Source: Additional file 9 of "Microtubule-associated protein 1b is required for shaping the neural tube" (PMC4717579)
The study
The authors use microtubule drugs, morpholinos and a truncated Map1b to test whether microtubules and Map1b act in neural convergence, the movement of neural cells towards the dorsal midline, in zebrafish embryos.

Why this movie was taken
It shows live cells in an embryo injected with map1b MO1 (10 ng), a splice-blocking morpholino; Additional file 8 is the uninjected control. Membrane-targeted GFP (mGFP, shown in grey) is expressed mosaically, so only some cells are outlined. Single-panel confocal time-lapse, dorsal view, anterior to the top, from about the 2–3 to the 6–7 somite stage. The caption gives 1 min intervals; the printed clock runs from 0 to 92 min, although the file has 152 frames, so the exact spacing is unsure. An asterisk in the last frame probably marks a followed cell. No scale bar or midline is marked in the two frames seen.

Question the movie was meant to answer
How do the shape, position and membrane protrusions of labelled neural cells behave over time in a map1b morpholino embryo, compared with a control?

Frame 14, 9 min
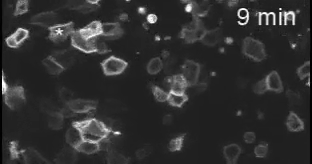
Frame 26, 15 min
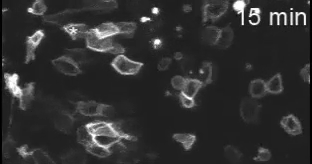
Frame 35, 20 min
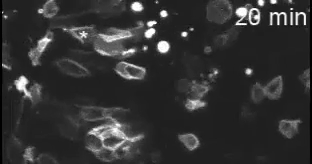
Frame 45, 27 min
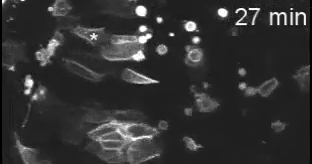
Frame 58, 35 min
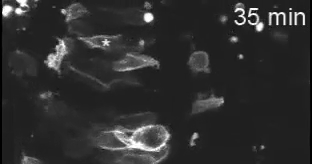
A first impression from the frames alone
A dim neighbour seems to acquire bright bodies as the adjacent bright cell breaks up. Seen: at 13-20 min a bright ruffled cell lies against an almost featureless dim cell. From 23 min the bright cell resolves into two or more rounded lumps. By 26-28 min bright bodies sit within or over the dim profile, and by 34-35 min only blurred spots remain before both fade. Known: non-professional phagocytes in early embryos can clear dying cells. Inference: the dim cell may be taking up fragments of a dying neighbour. Focal overlap or leaving the plane could look the same. The notes do not follow this pair.

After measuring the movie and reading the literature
Midline cells turn lumpy and fade from view
Two neighbouring cells at the midline of a zebrafish neural plate turn lumpy and fade within about 20 minutes, and the movie does not show one eating the other: of two bright bodies followed, one traces back to the dim cell's own membrane and one to the bright cell, and neither is seen being swallowed.

The cause of this event cannot be tested here: there is no z-stack, no death marker and no second membrane colour. What follows rests on one pair of cells.

The first reader saw a bright cell break up beside a dim one, with bright bodies then appearing in the dim cell, and suggested that the dim cell was eating a dying neighbour. The picture is real. The bright cell resolves into rounded lumps and spots appear within the dim profile. The pair shrinks from 674 to 154 pixels and loses about nine tenths of its signal between frames 26 and 58.

I followed two bodies. One of the two, A, links back to a ruffle of the dim cell, clear from frame 26 and faint before that, with a dim gap of 8-14 pixels to the nearest bright pixel. It most likely condensed from the dim cell's own membrane. Three measurements weaken this: two peaks compete in frames 34-38, A's signal roughly doubles, and it sharpens at a frame-38 jump. The other body, B, does come from the bright cell and separates from it by frame 46. It lies at the border or over the dim cell, and nothing shows it going inside.

Position changes the reading. Fig. 8a draws the dorsal midline beside or through this pair, so it is not far-lateral. Midline cells at this stage shrink their dorsal surface and are lost from the imaging plane (PMC6372647). One other midline cell measured in this movie also turned lumpy and faded to a dim patch, although its bright area first rose. Field-wide sharpness also fell at frames 45-52, as the pair faded. My best explanation is that both cells ruffle or bleb while leaving the imaged volume, about 50%. Death of the bright cell without uptake is about 27%, focus or overlap alone about 12%, and uptake about 8%.

None of the three other movies shows a clear equivalent in sampled frames, but only one is a fair comparison.

One side result matters to anyone using these files. By eye, the Fig. 8a row labelled Control matches Additional file 9, captioned as the morphant, in 3 of 4 panels. The row labelled map1b MO1 matches Additional file 8, captioned as wild type, in 4 of 4. The labels disagree, so this event should not be credited to loss of Map1b.

The paper shows the pair without comment. What is left as new is only the lumpy look and the separating body B, in one pair.

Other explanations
1. The bright cell dies and fragments, with no uptake shown. About 27%. For: separate bright lumps, a separating body B, loss of signal, a long tail with a beaded tip. Against: no death marker; a neighbouring midline cell looks similar; signal loss also follows from leaving the volume.
2. The dim cell takes up fragments of the bright cell. About 8%. For: B (1 of 2 bodies) separates at the shared border and lies at the edge of or over the dim profile; A gains signal. Against: A is not seen joined to the bright cell; B is not seen crossing the outline; no cup seen; no z-stack.
3. A focus change or overlap in a flattened stack makes the appearance by itself. About 12%. For: the jump at frame 38 and the field-wide sharpness drop at frames 45-52; the paper flattened stacks for protrusion analysis, though it does not say so for this movie. Against: spots persist for many frames, and B is seen to separate.
4. Division, or cells of the overlying enveloping layer. About 3%. Ring-like bodies would fit, but no dividing pair is followed.

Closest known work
Nearest: PMC6372647, opened by passages: same tissue, stage and dorsal view; medial cells shrink their dorsal surface and are lost from the plane. Left as new: only the lumpy look and the separating body B, in one pair, cause unknown.
PMC12509490, opened by passages and one section: single cells internalise within 20 um of the midline, with shrinking, oscillating surfaces and medially directed protrusions lying over more medial neighbours. Differs: no fragments described in what I read.
PMC13522565, opened by passages: zebrafish embryonic epithelium takes up apoptotic cells through phagocytic cups and arms, citing Hoijman et al. 2021 (not opened). Differs: earlier embryo, labelled dying targets, cups seen.
PMC8085119, opened by passages: mouse blastocyst cells clear dying neighbours; different organism and stage, with death markers.

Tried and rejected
Duplicate frames: none in frames 2-76. Drift as the cause: shifts are mostly 1-2 px or less. Focus change: not rejected, kept as a contributor. Transfer of body A from the bright cell: no link seen in the visible plane, but the track is ambiguous in frames 34-38 and weak in frames 22-25, so this is evidence against transfer, not proof. The same back-tracking does trace B to the bright cell, so it can find a link. 'Far-lateral' position: rejected from Fig. 8a. Searches on phagocytosis, debris and neurulation gave no report of uptake between neural plate cells. Not run: a time-matched measurement of midline cells in Additional file 8, and a computed match of figure to movie (figures are not available to the script).

